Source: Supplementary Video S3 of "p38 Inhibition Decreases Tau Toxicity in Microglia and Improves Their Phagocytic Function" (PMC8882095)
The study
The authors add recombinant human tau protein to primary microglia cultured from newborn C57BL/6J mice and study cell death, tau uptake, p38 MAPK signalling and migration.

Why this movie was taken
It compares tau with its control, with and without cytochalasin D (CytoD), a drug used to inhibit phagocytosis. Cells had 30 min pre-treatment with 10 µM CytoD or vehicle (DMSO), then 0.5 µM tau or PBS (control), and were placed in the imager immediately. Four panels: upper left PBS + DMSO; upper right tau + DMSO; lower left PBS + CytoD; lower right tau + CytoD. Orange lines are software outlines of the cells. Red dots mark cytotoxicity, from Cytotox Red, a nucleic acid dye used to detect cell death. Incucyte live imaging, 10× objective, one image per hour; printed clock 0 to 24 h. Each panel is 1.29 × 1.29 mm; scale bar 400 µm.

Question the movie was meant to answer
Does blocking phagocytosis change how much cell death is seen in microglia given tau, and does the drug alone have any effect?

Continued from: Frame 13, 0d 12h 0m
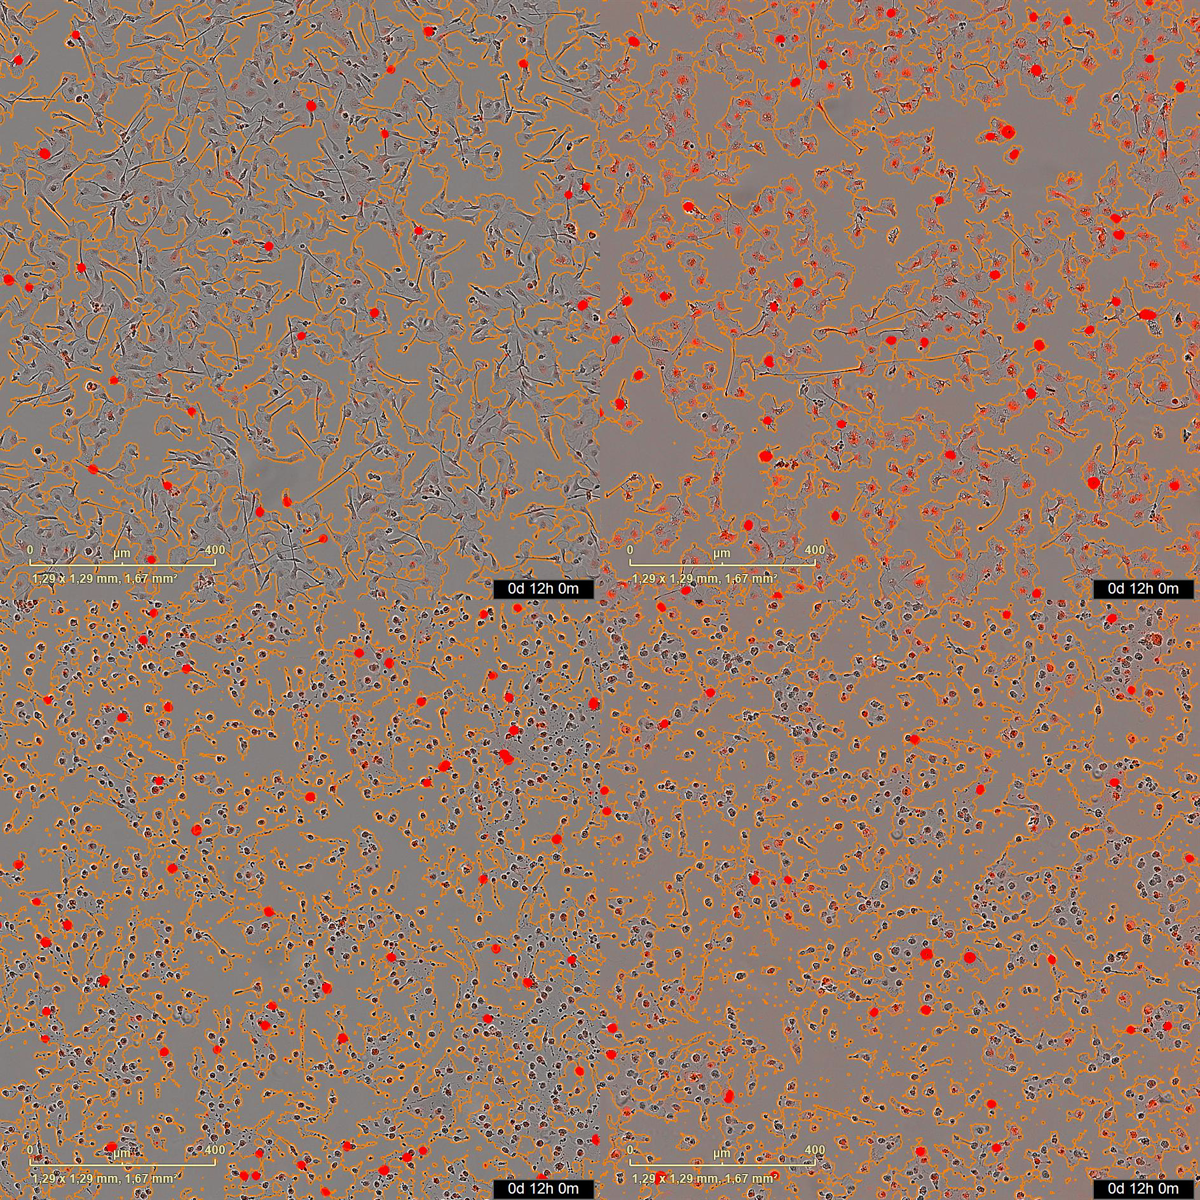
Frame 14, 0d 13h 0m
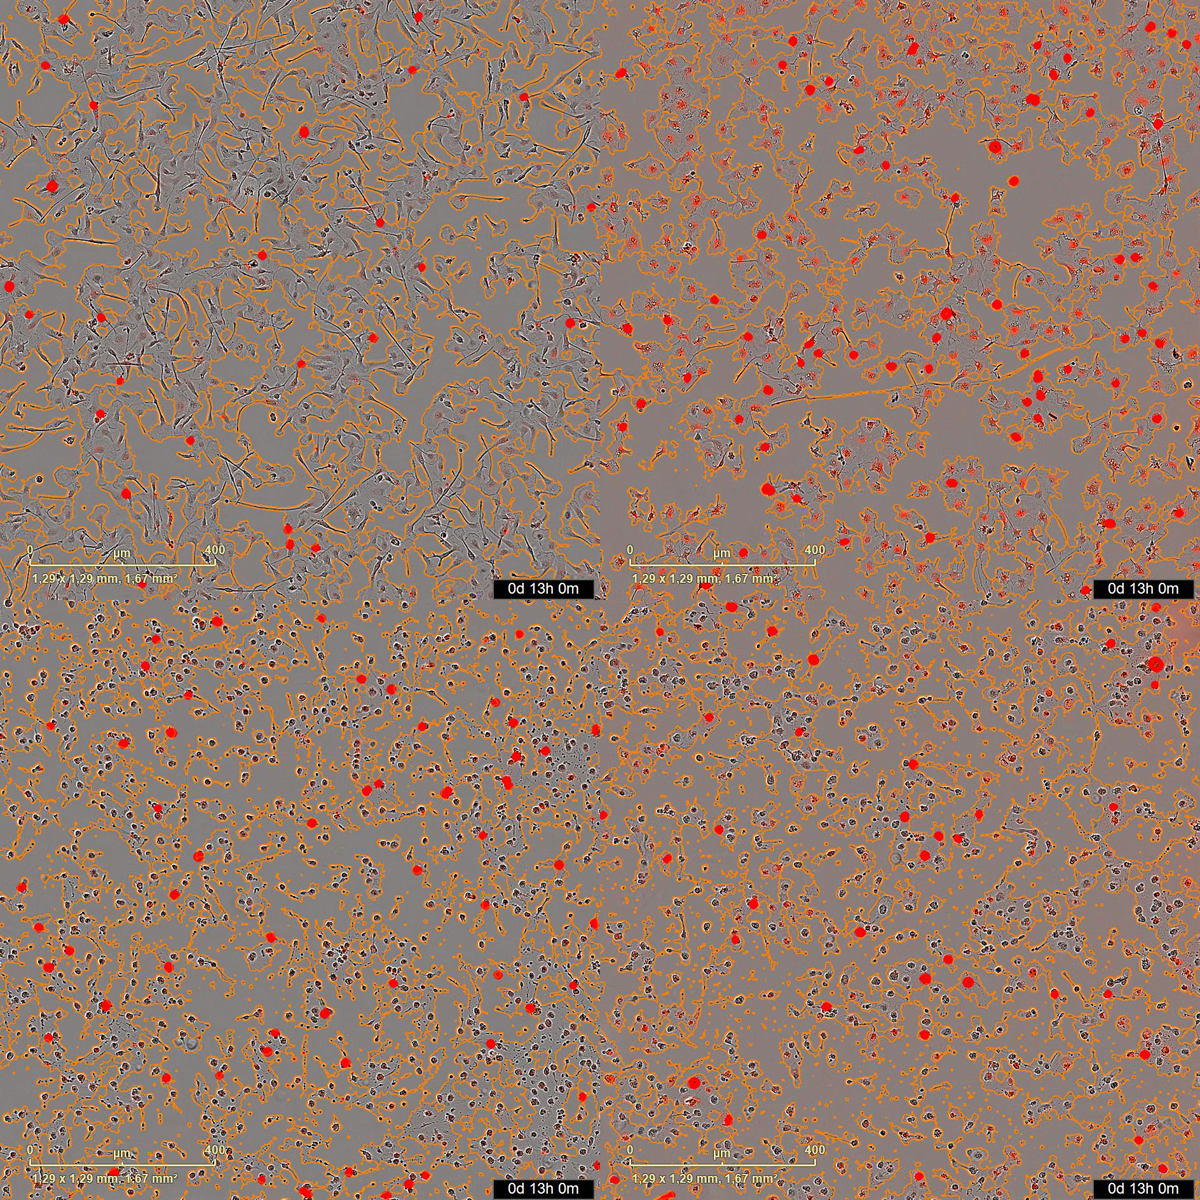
Membrane leakage keeps spreading through the tau + DMSO microglia: sharp Cytotox Red spots rise from about fifty to between sixty-five and seventy, while PBS + DMSO stays near twenty-five. The new spots are scattered, with a small group in one patch of cells. Many sit on cells that are still broad and attached, so these either became permeable before retracting or hold enough internal dye signal to be scored. Most neighbours remain flattened and grainy, and long thin processes persist, so the population still controls its shape.

Tau + CytoD gains perhaps five to ten spots, reaching the high thirties, so its rise has resumed after the pause at 12 h. Actin disruption still lowers the count relative to tau alone but does not stop the increase. The haze also strengthens at one edge, where spots are less certain.

PBS + CytoD barely changes, staying between fifty-five and sixty. Nearly all its spots persist on the same frozen cells, consistent with older deaths.

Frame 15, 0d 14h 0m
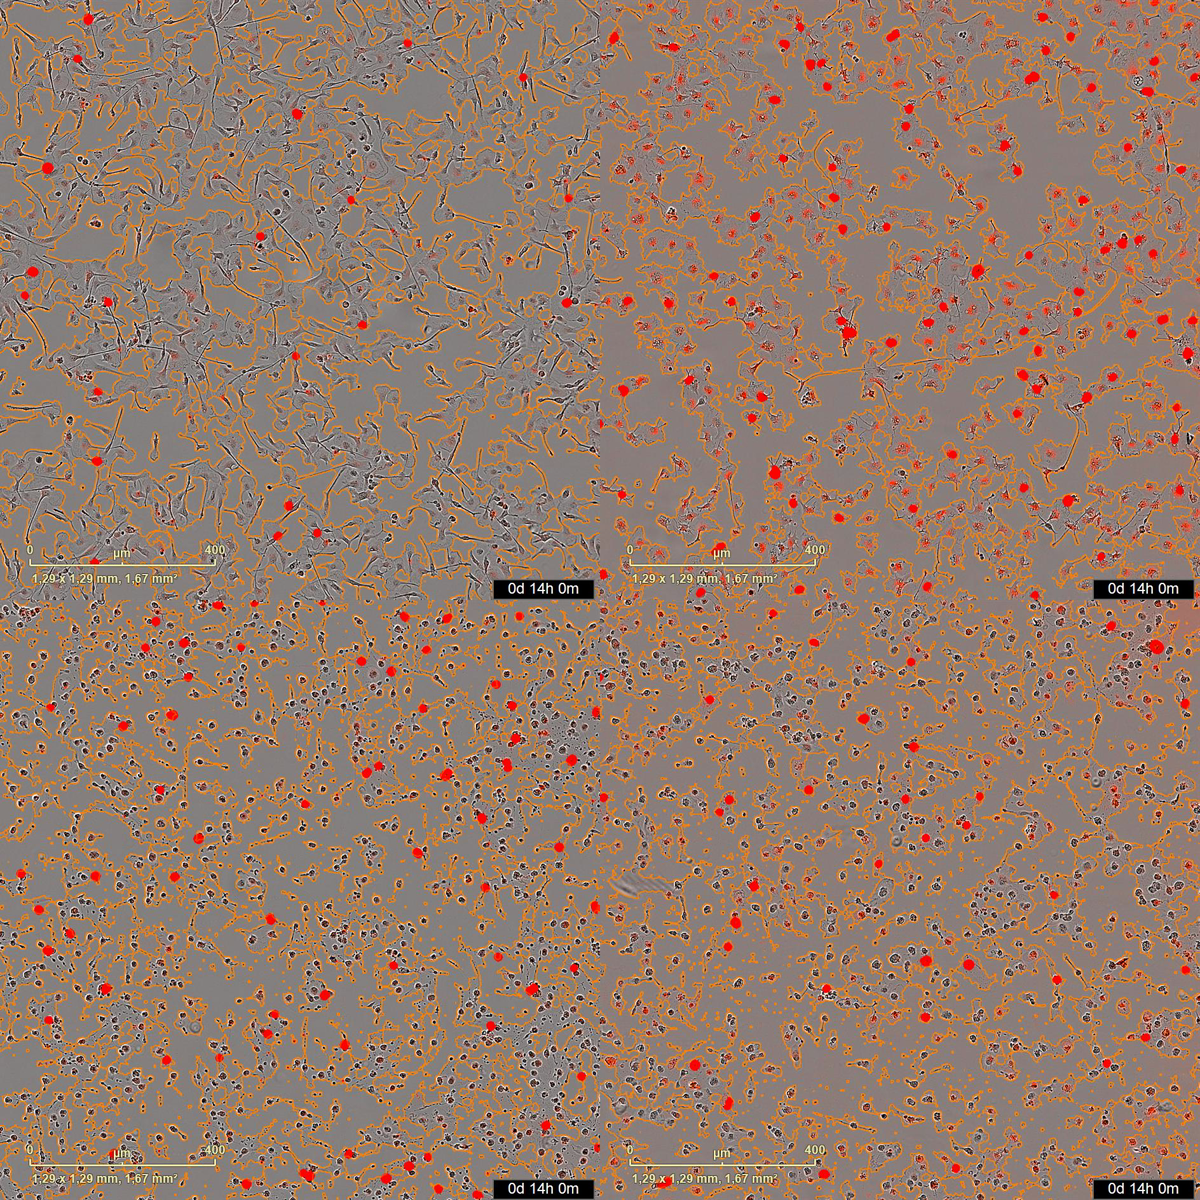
Tau + DMSO microglia continue to become permeable at an undiminished pace: sharp Cytotox Red spots go from just under seventy to about eighty-five, while PBS + DMSO stays in the low to mid-twenties. Some spots now coincide with dark, shrunken cells, including a small retracted group with merged spots, as expected of real death. Others still lie over spread cells, so dye accumulation is not excluded. Most neighbours remain broad and attached with grainy internal signal, and they keep changing shape, so the surviving cells still have a working cytoskeleton.

Tau + CytoD holds in the mid-to-high thirties. A dozen or so new spots are offset by about as many losses, so last hour's rise has not continued. PBS + CytoD rises from just under sixty to the mid-sixties: most earlier spots stay on the same immobile cells and about nine new ones appear, so some microglia become permeable under the drug without tau. The count in tau alone is now more than twice that with CytoD. This fits uptake contributing to the toxicity, but loss of actin-dependent spreading or signalling could also protect the cells.

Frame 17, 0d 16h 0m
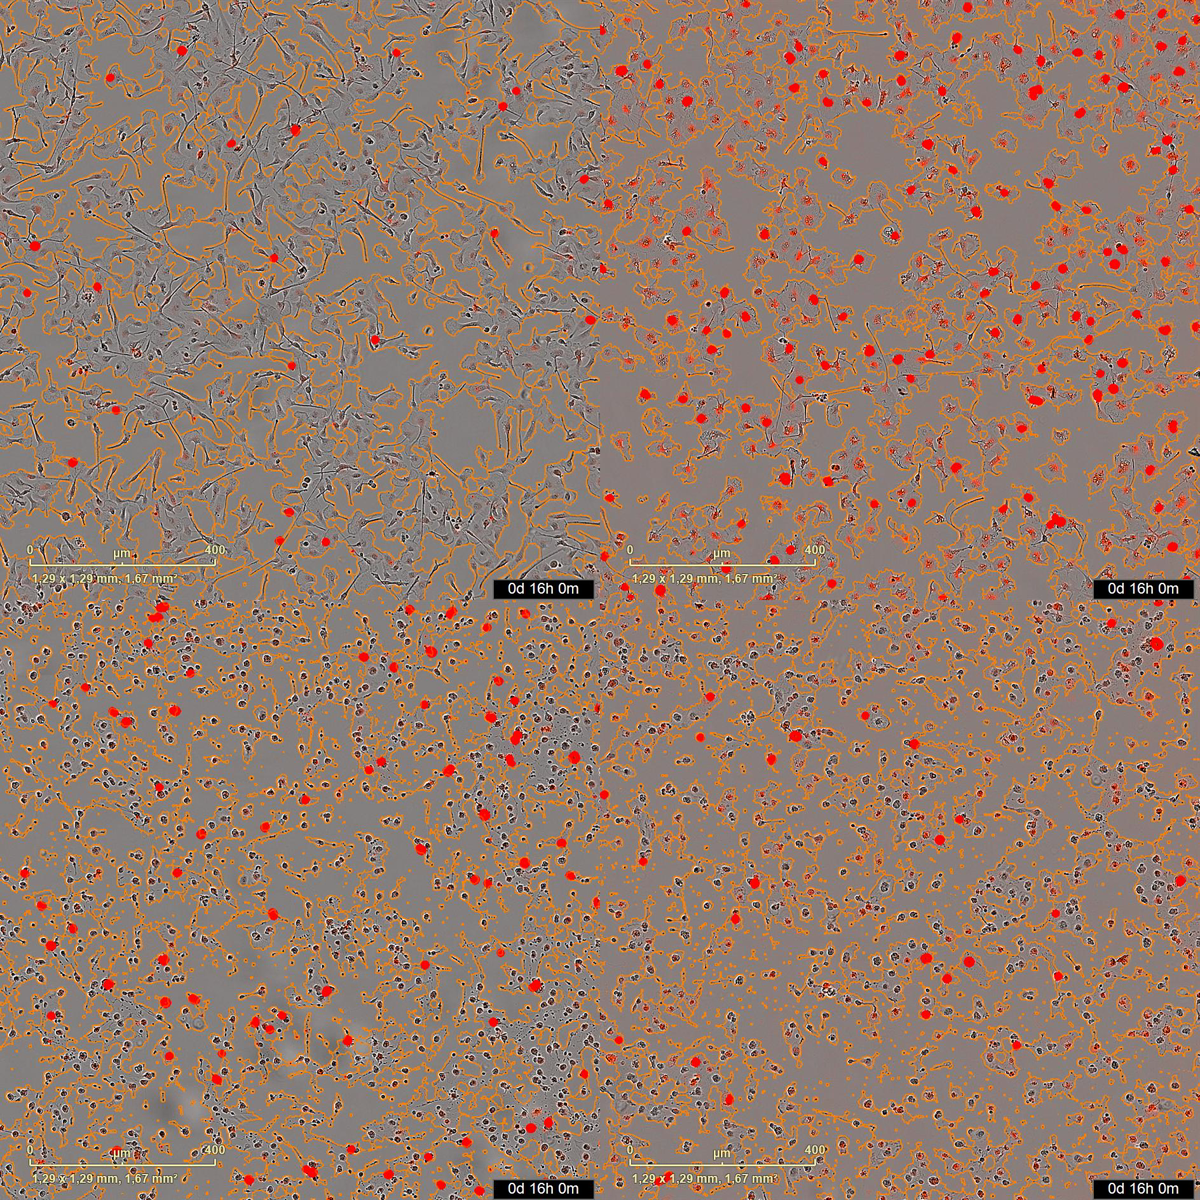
Membrane permeability keeps spreading through the tau + DMSO microglia. Sharp Cytotox Red spots climb from about eighty-five to nearly one hundred and twenty over two hours, most of the gain falling in the second hour, while PBS + DMSO stays near twenty, so time in culture alone does not explain the rise. Dying cells remain scattered, a few dark and retracted, among neighbours that still change shape. Many spots still overlie attached cells, so some could be internal dye crossing the threshold.

Tau + CytoD goes the other way, from the mid-thirties to just under thirty. Because its rounded cells barely move, spots that vanish between persistent ones probably reflect weak signal, fading nuclei or detachment, not recovery. The gap from tau alone is now about fourfold, strengthening the case for an actin-dependent step, though not specifically phagocytosis.

PBS + CytoD edges up from the mid-sixties to the low seventies, as new spots on immobile cells outnumber losses. It exceeds tau + CytoD, so its rise cannot be due to tau; baseline death, drug effects or dye detection must differ between the wells.

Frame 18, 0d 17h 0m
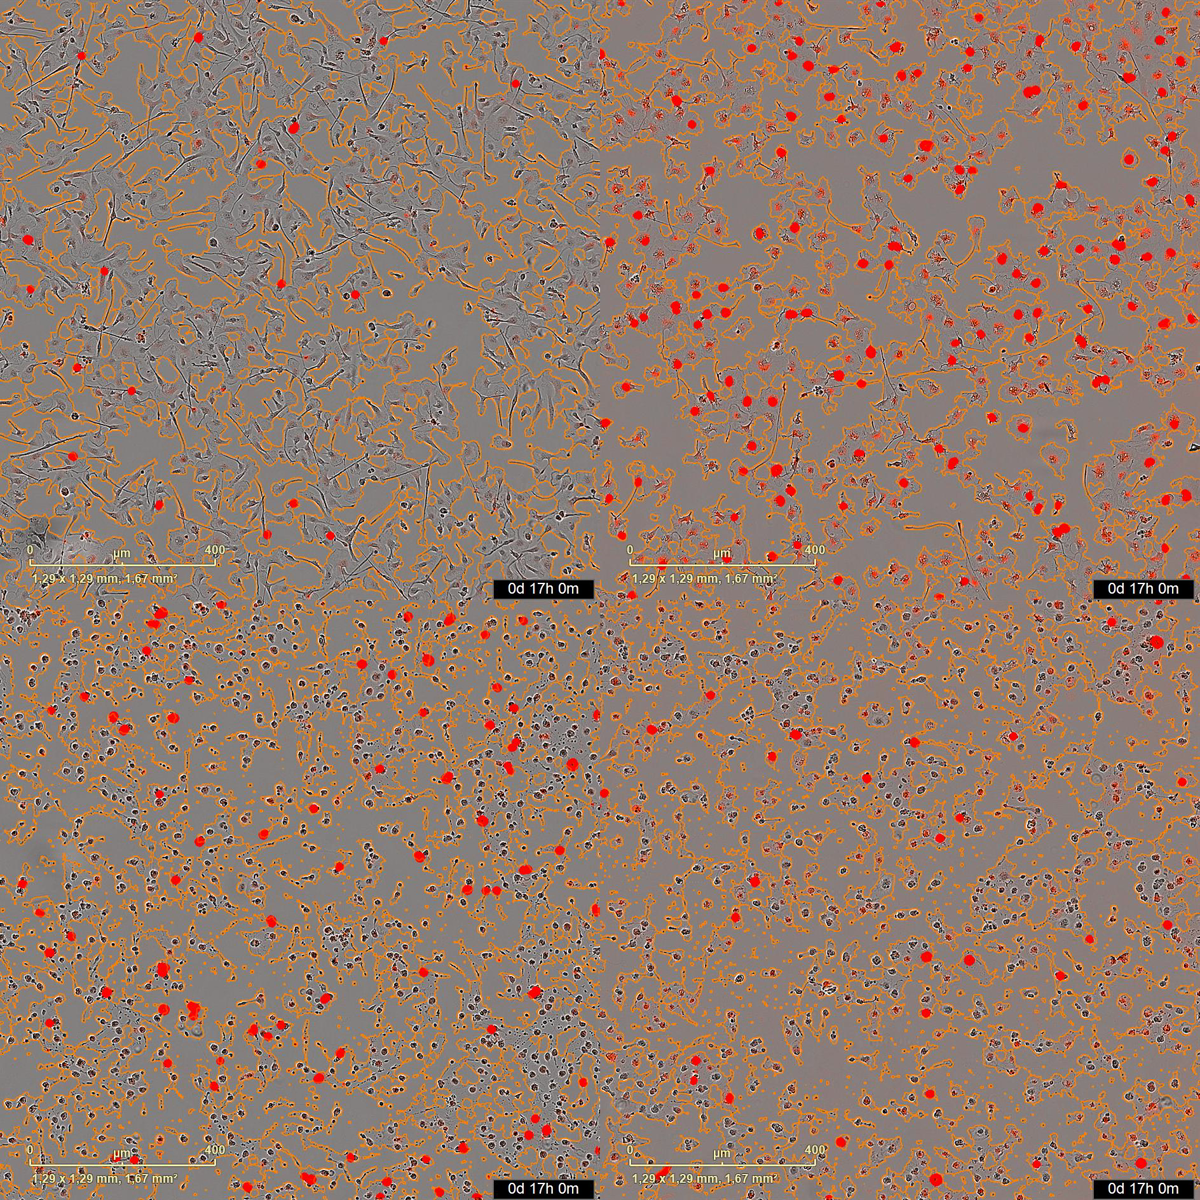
Membrane permeability is still spreading through the tau + DMSO microglia. Sharp Cytotox Red spots rise from nearly one hundred and twenty to about one hundred and thirty, while PBS + DMSO stays near twenty, so the increase still tracks tau rather than time in culture. New spots arise singly or in small groups throughout the culture, as if individual cells reach a damage threshold at different times. Many lie on cells with broad, attached outlines, so permeability probably often precedes visible retraction, though scored internal dye remains possible. Unspotted neighbours keep grainy signal and continue rearranging their long processes, so much of the population still remodels actively.

Tau + CytoD moves only from just under thirty to about thirty, with around ten spots lost and gained among persistent ones. The earlier fall is therefore better read as turnover than a lasting trend. PBS + CytoD rises again, from the low to the high seventies, with most old spots kept on the same rounded cells and several added. CytoD continues to restrain the tau-associated rise, but the drug well without tau is not static, and a specific role for phagocytosis remains unproven.

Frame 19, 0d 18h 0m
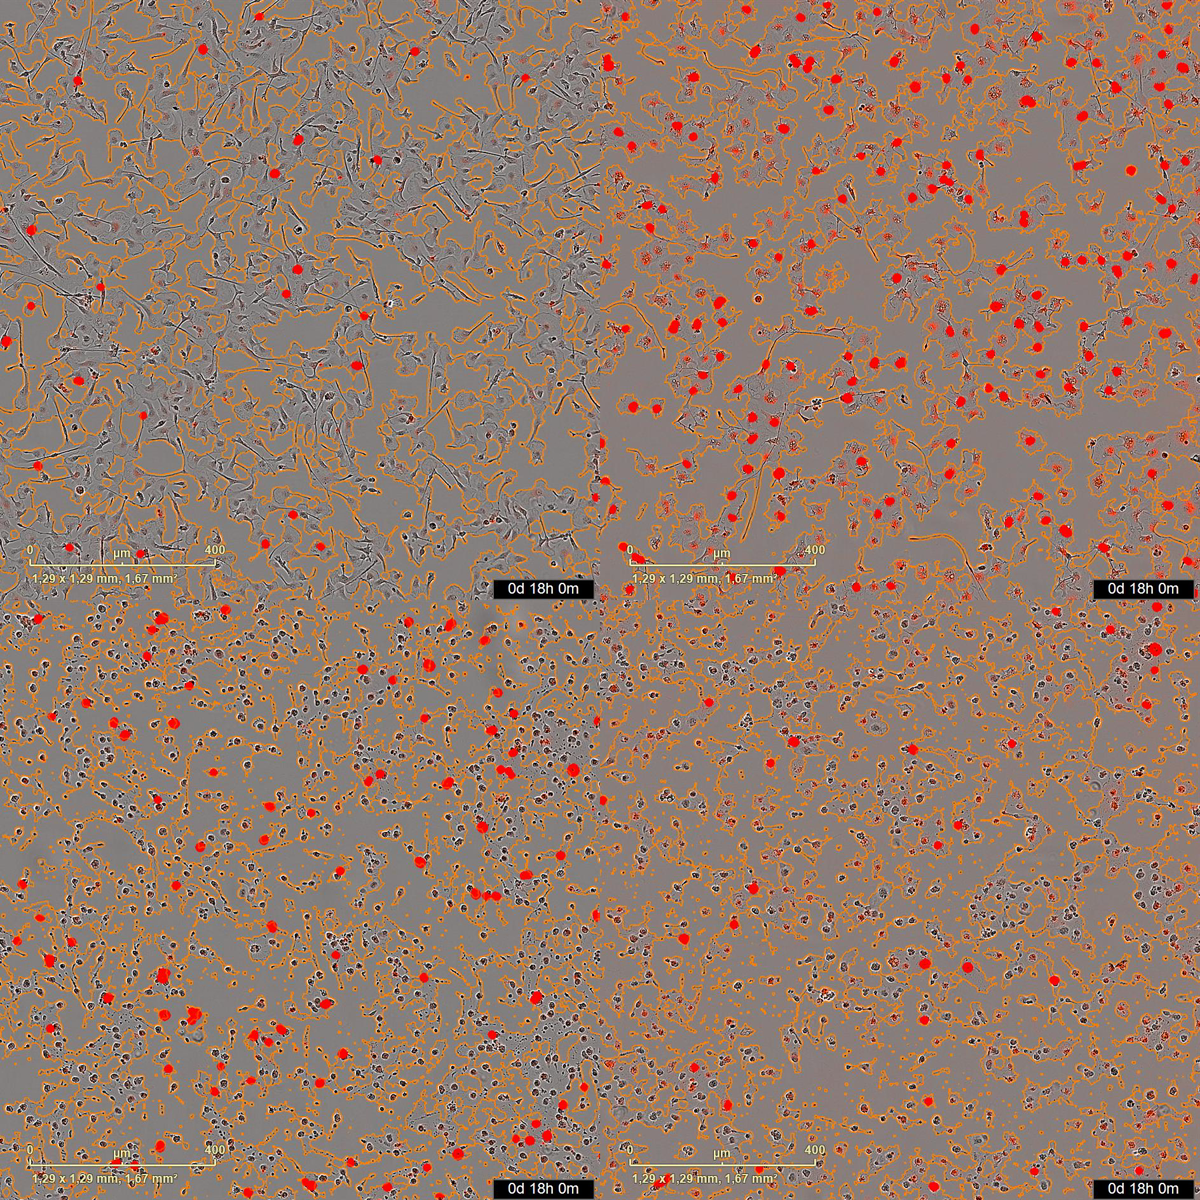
Tau + DMSO microglia keep becoming permeable at a steady, asynchronous pace: sharp Cytotox Red spots rise from about one hundred and thirty to just over one hundred and forty. Individual cells or small groups gain spots all over the culture, which fits internal damage accumulating at different rates better than a death front spreading between neighbours. Most spots still sit within attached outlines, but one strong spot now lies on an isolated, compact body without spread margins, as expected of a dead cell that has retracted. Unspotted neighbours remain flattened with grainy dye signal, so more cells could still cross the threshold.

PBS + DMSO reads in the mid-twenties, within its earlier range. Tau + CytoD stays near thirty: many spots persist on the same cells, while a few gains and losses cancel. PBS + CytoD rises from the high seventies to the mid-eighties, gaining about ten spots and losing two or three among immobile cells. The drug therefore still restrains the tau-associated rise, but permeable cells are accumulating under it without tau. Slow drug toxicity or failure to clear cells that die anyway could both explain this.

